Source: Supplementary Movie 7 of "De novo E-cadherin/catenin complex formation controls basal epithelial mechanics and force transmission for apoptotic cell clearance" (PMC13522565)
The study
The authors induce cell death in some cells of early zebrafish embryos and film how the outer surface epithelium interacts with the dying cells. They test the role of the adhesion receptor E-cadherin and its catenin partners.

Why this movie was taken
It compares epithelial cells in two live embryos. Top panel: control embryo. Bottom panel: embryo injected at the 1-cell stage with a morpholino against E-cadherin (MO). Red is Lyn-tdTomato, a membrane marker co-expressed with the pro-apoptotic protein Bax in a mosaic subset of cells (Bax+ cells). Cyan is most likely Lifeact-GFP, which labels F-actin (line not stated for this movie). A white line outlines one cell in the control panel at the start, probably an epithelial cell being followed. Confocal imaging; the printed clock runs from 0 to 1 h 56 min 54 s, probably from about 4.5 to 6.5 h post fertilization. Scale bar 20 µm.

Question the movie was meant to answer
What happens to red-labelled material in and around the epithelial cells over about two hours, and does it differ between the two embryos?

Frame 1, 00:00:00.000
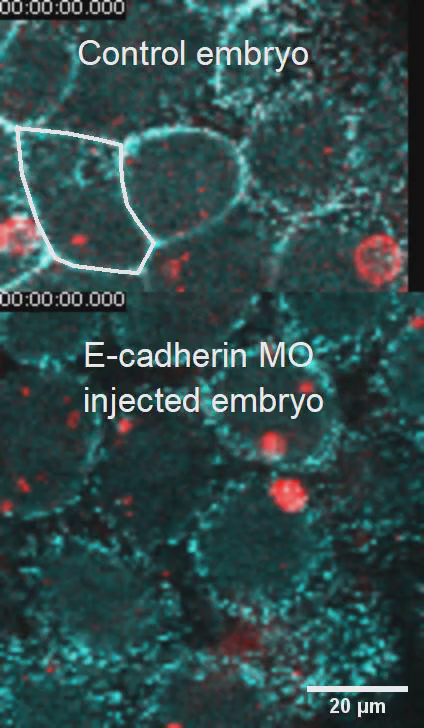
The surface epithelium of the early zebrafish embryo (the enveloping layer) is a single sheet of flat cells sealed by junctions, in which E-cadherin binds neighbours together and catenins couple it to cortical F-actin. At this stage the embryo has no professional phagocytes, and earlier work showed that these epithelial cells clear dying cells themselves, extending actin-driven cups around apoptotic fragments. Here Bax permeabilises mitochondria in a mosaic subset of cells, and Lyn-tdTomato marks their membranes, so debris can be followed. Depleting E-cadherin asks whether the adhesion system also contributes to uptake or to what happens to debris afterwards.

Death is already under way, since both embryos contain rounded Lyn-tdTomato bodies and smaller particles that are probably apoptotic fragments. In the control, F-actin (probably Lifeact) forms smooth, continuous borders between several cells. The outlined cell has a small particle within its contour and a curved actin structure nearby, possibly a cup or ruffle, though no large fragment sits in it. In the morphant, cortical actin is broken into puncta and dark gaps separate many cells, consistent with weakened adhesion, although a different focal depth could contribute. Compact fragments overlap or abut these cells too, but one optical plane cannot show whether any are engulfed.

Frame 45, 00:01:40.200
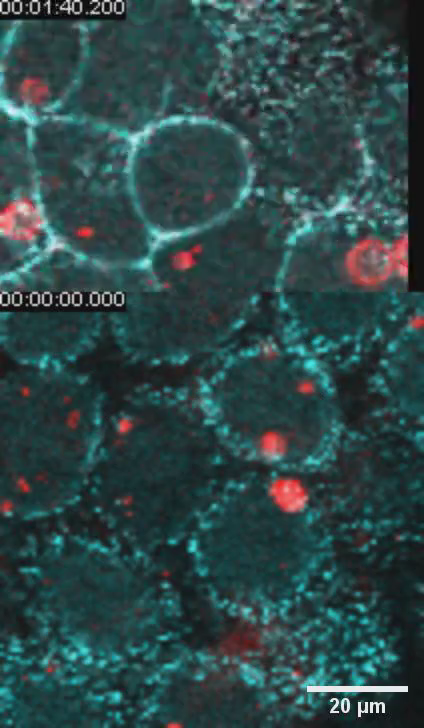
In the control embryo, the outlined epithelial cell stays sealed to its neighbours while actin just under its surface remodels. With the outline gone, a nearly continuous F-actin cortex is visible around it, meeting its neighbours at bright corners where several cells join. The curved actin structure has loosened into faint patches within 100 s. That is fast enough for a ruffle or cup to disassemble, but borders are sharper throughout this panel, so a slightly deeper focal plane could also explain it. The small Lyn-tdTomato particle has kept its place in the cell, consistent with cargo already internalised, while the large apoptotic body still abuts the cell's border from outside. A rounded body now visible in another cell probably came into focus; no uptake was seen.

The morphant's clock still reads zero, so its unchanged state says nothing yet about E-cadherin. Dense actin speckles also appear in the control, probably where the plane grazes the apical cortex, so the morphant's puncta are weaker evidence of a broken cortex than I suggested.

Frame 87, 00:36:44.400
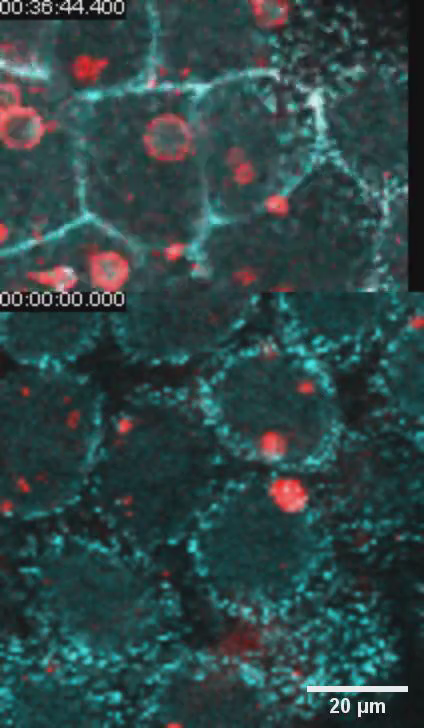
The outlined control cell now holds a large apoptotic body, roughly 9 µm across, and has probably engulfed it. At about 25 min the body was a blurred Lyn-tdTomato patch near the border with the rounded neighbour. By about 28 min it was a sharp ring against that border, and now it lies clear of the border within the cell's contour. The body probably rose into the plane from below, where dying deep cells would lie, though refocusing could mimic this and the engulfment itself was not captured.

The ring is the dead cell's own membrane, still intact around its contents. No bright actin coat surrounds it, which fits a closed phagosome that has shed its cup, although a cup below this plane would be missed. Similar bodies within neighbouring cells' contours suggest that several cells are taking up debris.

The once-rounded neighbour now has straighter borders, possibly having flattened after mitosis. The small particle can no longer be followed reliably. The morphant's clock still reads zero, so no comparison is possible yet.

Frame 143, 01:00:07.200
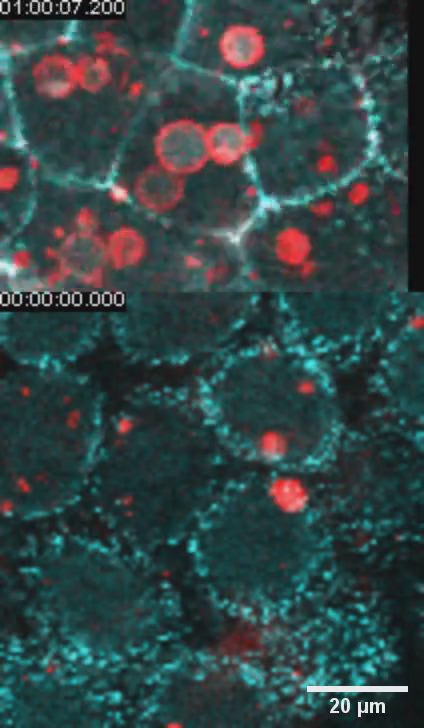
The outlined control cell appears to be accumulating apoptotic bodies. The single Lyn-tdTomato ring, about 9 µm across, is joined by one of about 11 µm by 40 min and one of about 8 µm by 58 min. The newest lies against the lateral border. The neighbour across that border showed only smaller fragments in this plane at 48 min, so the body probably came from below, either by uptake or by rising into focus. Its entry was not captured.

Once inside, the bodies touch but keep separate rims, suggesting individual phagosomes that have not fused, and none clearly shrinks. All three still hold presumed Lifeact-GFP above the cytoplasmic level, but the first to arrive holds least: about 1.2-1.4 times cytoplasm at 43-56 min, against 1.6-1.8 times in the 11 µm body. GFP dims in acid, so the oldest phagosome may be maturing first, although it may also be drifting out of focus.

The cell above may complete an uptake. A body about 8-9 µm across appears in it at 53 min with a bright F-actin patch on one flank, and the patch is gone 100 s later, as when a cup closes and disassembles. At the outlined cell's lower border, a dense actin-rich mass with some Lyn-tdTomato overlap peaks at 48 min and disperses within about 3 min. It could be an uptake protrusion or a passing dying cell. The morphant's clock still reads zero, so the comparison must wait.

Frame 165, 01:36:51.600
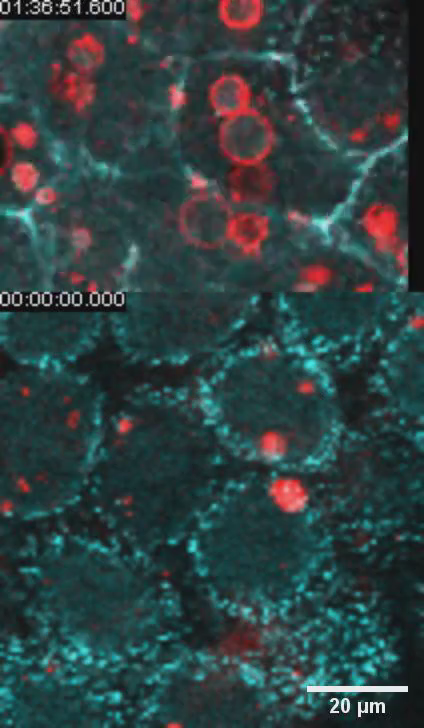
The control epithelium now looks to be storing and beginning to process its debris rather than taking in much more. The outlined cell keeps its three apoptotic bodies for the whole interval. They rearrange from a cluster into a row, still with separate rims. Two more bodies, in the cell below, have come to lie just across the border. The F-actin border between the two groups is clear until about 1 h 30 min, so this is repositioning within or along with the cells, not evidence of transfer.

The interiors lose presumed Lifeact-GFP signal while the Lyn-tdTomato rims persist. Relative to the surrounding cytoplasm, the largest body falls from about 1.7 to 1.3 times and the newest from about 1.9 to 1.4 times. Both stay sharp and keep their diameters, about 11 and 8 µm, so defocus is an unlikely cause. Uniform bleaching alone would not lower the ratio, although living cytoplasm can replace bleached GFP and a dead body cannot. Acidification or proteolysis inside the phagosomes is therefore plausible, as GFP is more acid-sensitive than tdTomato, and any loss of size is slow.

An actin-rich round patch near the lower corner at 1 h 07-1 h 12 fades by 1 h 18, possibly a transient cup, but no uptake follows visibly. The morphant's clock still reads zero.

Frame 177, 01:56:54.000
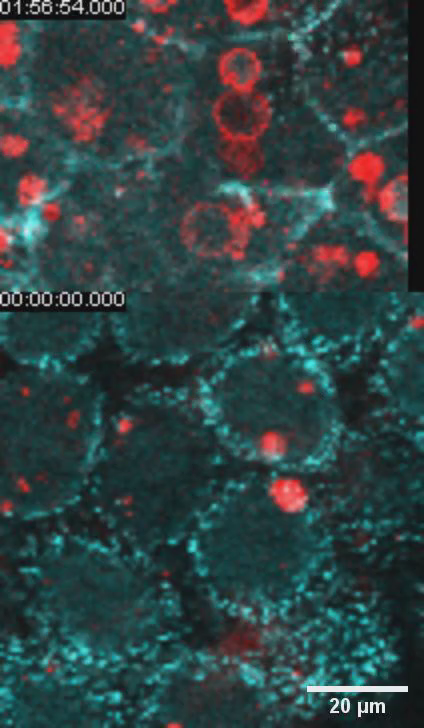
The control epithelium now seems to be breaking down some of its stored debris. In the cell below the outlined one, the smaller Lyn-tdTomato ring elongates, then by about 1 h 50 min becomes a beaded cluster against its larger neighbour, whose rim turns patchy. A ring and clump in a cell to the left also become granular. Phagosomes elsewhere vesiculate like this as they resolve, but an apoptotic body fragmenting on its own, or leaving focus, would look similar.

The outlined cell keeps its three bodies. The two sharp ones hold their size while the middle interior darkens, so processing is uneven.

F-actin spreads from the lower corner as a sheet beside the fragmenting body, then resolves into narrow bands. This may be a protrusion, like the "epithelial arms" described earlier in this tissue, or a shifting junction. Brief actin rings farther left resemble uptake cups, so engulfment may continue.

The morphant's clock never advanced, so these frames cannot test the E-cadherin effect over time.

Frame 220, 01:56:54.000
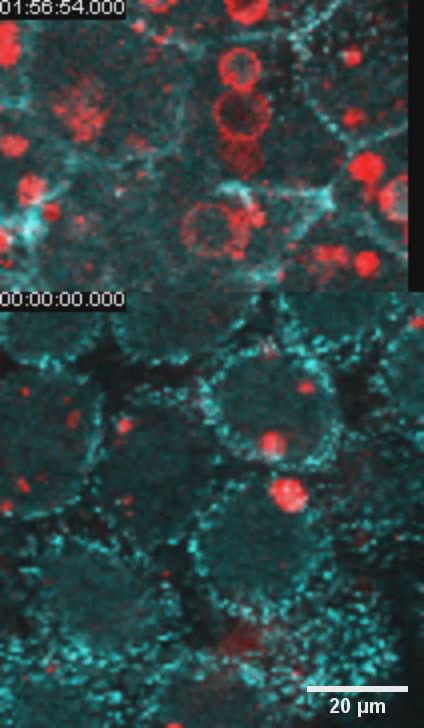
Neither embryo advances here: both clocks are held, so no biological time passes. The outline drawn again on the control cell encloses all three apoptotic bodies, and its lower edge follows the F-actin border. This supports my reading that the large ring and beaded cluster belong to the cell below.

A morphant cell is now outlined at its own time zero, so I was wrong to treat its stalled clock as ruling out a comparison; its recording probably plays next. This cell is rounded and bordered by punctate F-actin, with dark gaps on several sides. That fits weakened E-cadherin adhesion, though rounding for division or a different focal depth remains possible. It already has two compact Lyn-tdTomato particles within its contour, roughly 3 and 5 µm across, which may be engulfed or lie above or below it. A larger body sits just outside, against the next cell. Whether this cell takes up, keeps or loses such debris is the test to come.

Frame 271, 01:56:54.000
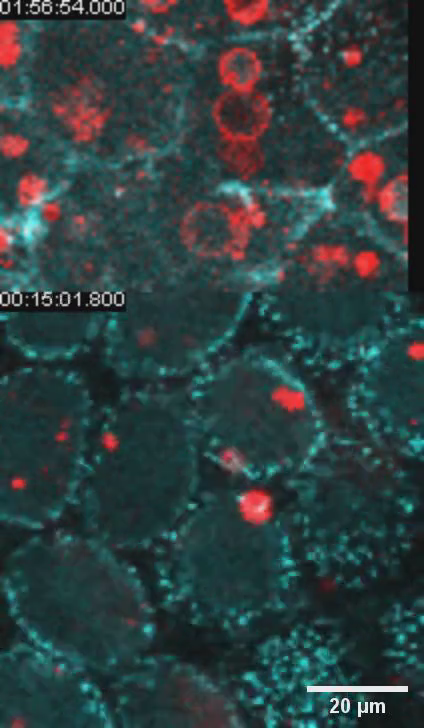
The morphant clock now runs while the control is held. Over 15 min the outlined morphant cell rearranges small debris but gains no large apoptotic body. Its upper Lyn-tdTomato particle starts about 3 µm across. A fainter second particle is beside it within 2 min and lies deeper in the cell at 5-7 min. The two then meet, and by 13 min there is a two-lobed body about 6-7 µm long just under the cortex. The particles have probably docked or fused, though a larger fragment moving into focus would look similar.

The lower particle dims and ends at the cell's edge, overlapping F-actin. This could mean expulsion, an attached fragment that was never fully internalised, early digestion, or loss of focus; release into the gap is not seen. The larger body outside, about 7 µm, stays between this cell and the next without visible engulfment.

Cells across the field stay rounded and separated by gaps, so mitotic rounding is an unlikely explanation. Weakened adhesion in the surface layer fits better. In the study's whole-embryo movie, the E-cadherin morphant's surface epithelium starts with the same rounded, separated cells while the control's is already a joined sheet, so a plane through deep cells is unlikely to explain the gaps.

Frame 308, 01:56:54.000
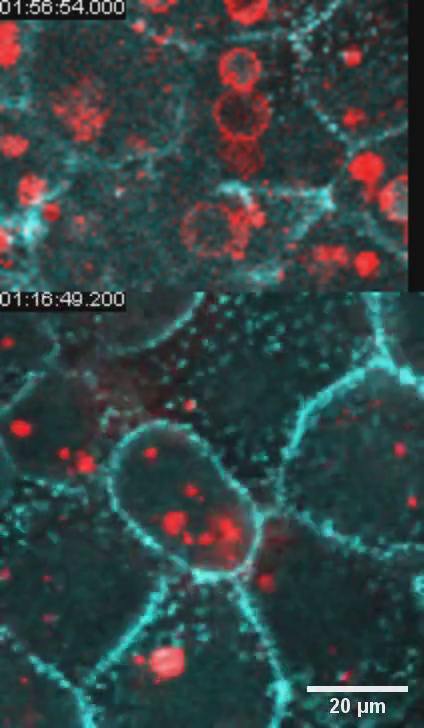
The morphant epithelium can apparently still take up debris despite E-cadherin depletion. The roughly 7 µm body beside the outlined cell first straddles the cortex of the cell below. By 35 min it lies inside a continuous F-actin border, then moves deeper, keeping its size and a pale interior that suggests retained Lifeact-GFP. This is probably engulfment, although no clear cup was seen and a focus change could contribute. At about 1 h 10 min a bright F-actin shell wraps this body, about twice the level just before and after, and is gone within 100 s. As the body had apparently been inside for half an hour, this looks less like an uptake cup than like the transient actin flashes described on macrophage phagosomes (PMC2920849).

The outlined cell keeps its debris, and the lower particle moves inward, which makes my expulsion idea unlikely. The two larger bodies draw close by about 1 h 07 min. By 1 h 17 min the one nearer the lateral border is a granular cluster within a diffuse haze, possibly phagosome fragmentation or debris from another depth. Unlike the control cell, it acquires no 8-11 µm rings, but one cell cannot show whether E-cadherin loss is the cause.

F-actin borders become continuous and most gaps close. In the study's whole-embryo movie the gaps also close across the morphant surface over the first hour, so tissue-wide recovery of contact is likelier than a local focus shift. EpCAM shares adhesion in this layer with E-cadherin (PMC2700972) and could support it.

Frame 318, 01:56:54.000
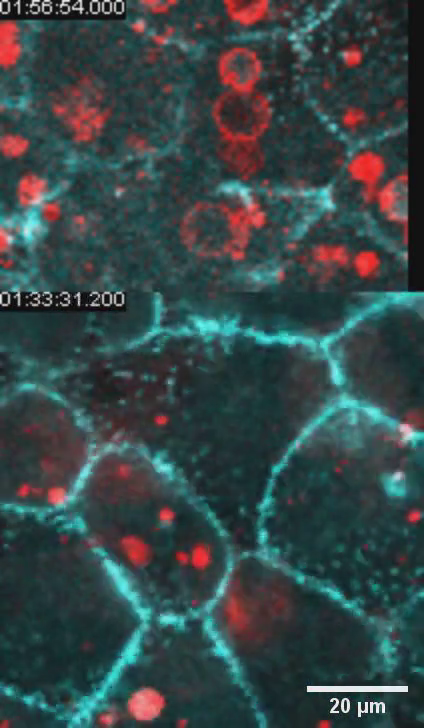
The outlined morphant cell holds its debris as several small, separate bodies, with little sign of further breakdown. The granular cluster near the lateral border loses its diffuse part by about 1 h 25 min and resolves into a compact body of about 4-5 µm with a small companion. This weakens my phagosome-fragmentation reading: the haze was probably debris above or below the plane, although partial clearance remains possible. The body below keeps its 7 µm size and pale interior, so its processing is slow too.

As that haze fades, a broader Lyn-tdTomato haze, eventually about 12 µm wide, develops across the border in the neighbour and brightens near the shared edge. A large, unfocused apoptotic body beneath both cells could explain this; the F-actin border stays intact and no transfer is seen.

The cells become angular, with straighter F-actin borders meeting at sharp corners. They probably retain tension-bearing junctions through residual E-cadherin or other adhesion proteins, though the plane may also have shifted to junction level.

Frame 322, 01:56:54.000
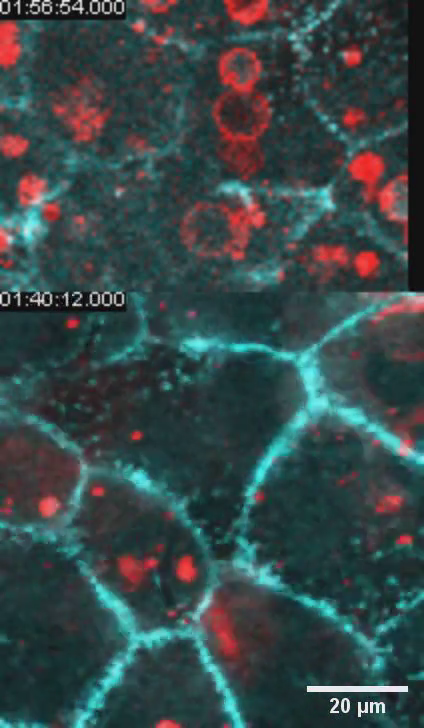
The outlined morphant cell keeps shuffling its debris, while a cell to its right may be completing an uptake. In the outlined cell, the two main bodies, about 4-6 µm each, stay apart. The two small particles, one above and one beside the right-hand body, line up between the large bodies by 1 h 38 min. By 1 h 40 min they lie near the left one. This fits small phagosomes carried by the cytoskeleton toward docking, but no fusion is seen, and flow or independent drift could look the same.

In the right-hand cell, a compact F-actin-rich patch fades within about 3 min, leaving a Lyn-tdTomato clump in roughly the same place. A phagosome shedding its actin coat would do this, though a focus change is possible.

The neighbour's Lyn-tdTomato haze sharpens into a streak about 10 µm long beside the shared border, perhaps a body pressed against it. The F-actin border persists, and although tiny particles appear on the outlined cell's side, no crossing is visible.

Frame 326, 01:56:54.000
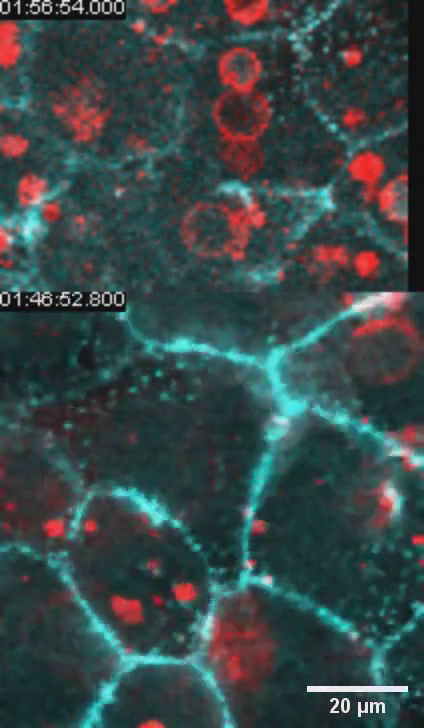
In the morphant, a cell to the right of the outlined one repeatedly builds F-actin around its debris. A compact actin-rich spot flashes at about 1 h 42 min and is gone within 100 s, leaving Lyn-tdTomato clumps. An actin crescent then appears against the clump at 1 h 47 min. This weakens my idea of one phagosome shedding its coat. Repeated uptake attempts, or the transient "actin flashes" known on phagosomes in other cells, fit better, though each lasts only a frame or so.

The neighbour's streak broadens into a body about 12 µm wide against the shared border, so it was probably one edge of a large body coming into focus. Farther up, a Lyn-tdTomato arc becomes a ring about 13 µm across, showing that large bodies also occur within morphant cell contours.

The outlined cell keeps both main bodies. The small particles meet the left one and briefly cannot be resolved, but separate particles reappear, so fusion remains unproven.

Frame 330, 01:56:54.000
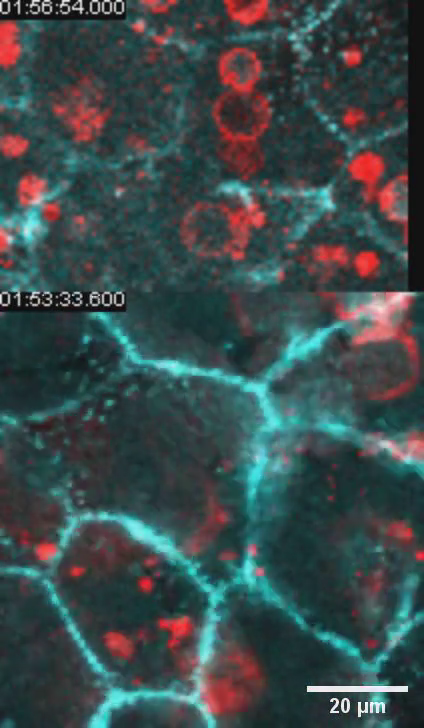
The outlined morphant cell is now remodelling one of its debris compartments. The body nearest the lateral border tapers toward the small particle beside it by 1 h 50 min, then becomes lobed, growing from about 4-5 to 7 µm in length. The particle has probably docked or fused with it, although tubulation, early fragmentation or rotation of an irregular body could look the same. The other main body keeps its size. A faint central particle sharpens into a distinct spot about 2-3 µm across, more likely entering focus than newly engulfed.

In the right-hand cell, the actin crescent disappears within 100 s and its clump becomes scattered granules amid diffuse F-actin. This fits actin flashing on debris that is breaking up, with defocus as an alternative.

In the cell above, a curved Lyn-tdTomato band forms, possibly the rim of another large body. The 12 µm neighbouring body still presses against a continuous F-actin border, so transfer remains unsupported.

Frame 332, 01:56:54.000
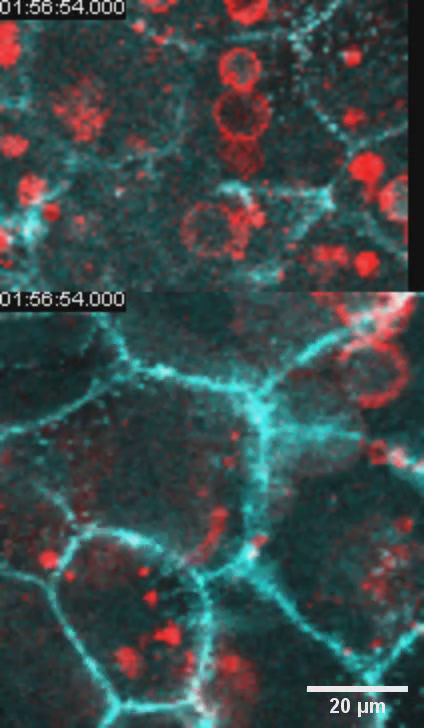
The outlined morphant cell appears to be shedding part of its debris compartment. By 1 h 55 min the body nearest the lateral border loses its lower lobe, and a separate Lyn-tdTomato patch lies lower along that border. My docking-or-fusion reading is therefore weaker; fission or temporary contact fits as well.

The neighbour's 12 µm body meanwhile dims and shrinks to a smaller clump, so debris now lies on both sides of the border. Passage between the cells is possible, but the F-actin border stays largely continuous and no crossing is seen. A detached lobe, or a deep body straddling both cells, could explain it. Fine actin strands near the upper corner may be small protrusions.

In the cell above, the curved band becomes a knobbed rod about 10 µm long, more like a membrane tubule than the rim I proposed.

At matching end times, the control cell holds three large rings and the morphant cell several smaller bodies, so E-cadherin depletion does not abolish debris retention. Two cells cannot show whether it causes the size difference.

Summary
The surface epithelium clears dying cells itself, since the early embryo lacks professional phagocytes. In earlier work, actin-driven cups engulfed apoptotic fragments, while E-cadherin and catenins held the sheet together. Here, the outlined control cell went from one small Lyn-tdTomato particle at 0 min to one large apoptotic body by about 28 min, two by 40 min and three by 58 min, about 9, 11 and 8 µm across. It kept all three to 1 h 57 min, with separate rims and no change in size in the two that stayed sharp. Their interiors lost presumed Lifeact-GFP signal from about 1 h onward, so processing may have begun. A body in the cell below became a beaded cluster by 1 h 50 min.

The morphant cells began rounded and separated by gaps, then formed continuous, angular F-actin borders from about 1 h. The outlined morphant cell held several small, shifting bodies. A 7 µm body beside it was probably engulfed by the cell below by 35 min, and F-actin briefly wrapped it at 1 h 10 min. Entry into the outlined cells was never captured directly, and focus changed in both embryos.

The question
The movie answers this partly. Control epithelial cells probably take up apoptotic bodies and retain them as large, rounded compartments for an hour or more; the frames at 0, 1 h 00 min and 1 h 57 min show this best. The outlined morphant cell also retains debris, but as smaller, irregular bodies that shift, touch and separate (morphant clock 15 min, 1 h 40 min and 1 h 57 min). Over the whole fields, bodies wider than 6 µm rise from about 2 to 5-7 in the control but only from 1 to about 2 in the morphant. So E-cadherin depletion does not abolish uptake or retention, but large bodies accumulate less. A companion movie suggests one reason: a morphant epithelial cell builds an F-actin cup on a large apoptotic body, fails to enclose it and has lost contact by about 35 min. Causation is unproven here, with one embryo per condition in one plane, uncontrolled debris supply, and another morphant cell contour containing a 13 µm ring.

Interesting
First, the control's largest body falls from about 1.7 to 0.8 times cytoplasmic GFP between 40 min and 1 h 57 min, while its Lyn-tdTomato rim stays sharp at 11 µm. The morphant's 7 µm body still holds about twice the cytoplasmic level an hour after its probable uptake. Acidification or proteolysis before membrane breakdown would explain the fall, and processing may be slower in the morphant. My confidence is moderate for the fall, as bleaching may contribute, and low for the comparison of single bodies. LysoTracker or a pH-sensitive cargo reporter, with and without bafilomycin, would test it.

Second, morphant borders change from punctate F-actin with gaps to continuous lines meeting at sharp corners. A whole-embryo companion movie shows the same change across the surface, so it is probably real recovery of contact. E-cadherin morphants have been reported to have a normal-looking surface layer by 5.5 h, with contacts lost only when EpCAM is also missing (PMC2700972). Depleting both while filming uptake would separate sheet adhesion from a role at the cup.

Third, F-actin appears on morphant debris and vanishes within about 100 s: a shell around the engulfed 7 µm body at 1 h 10 min, and spots or crescents in another cell (1 h 40 to 1 h 50 min). The shell, on a body already inside, fits the actin flashes known on macrophage phagosomes (PMC2920849); the others could be repeated uptake attempts. My confidence is moderate to low, since each lasts about one frame. Faster volumetric imaging with a phagosome marker, plus Arp2/3 inhibition, would distinguish them.

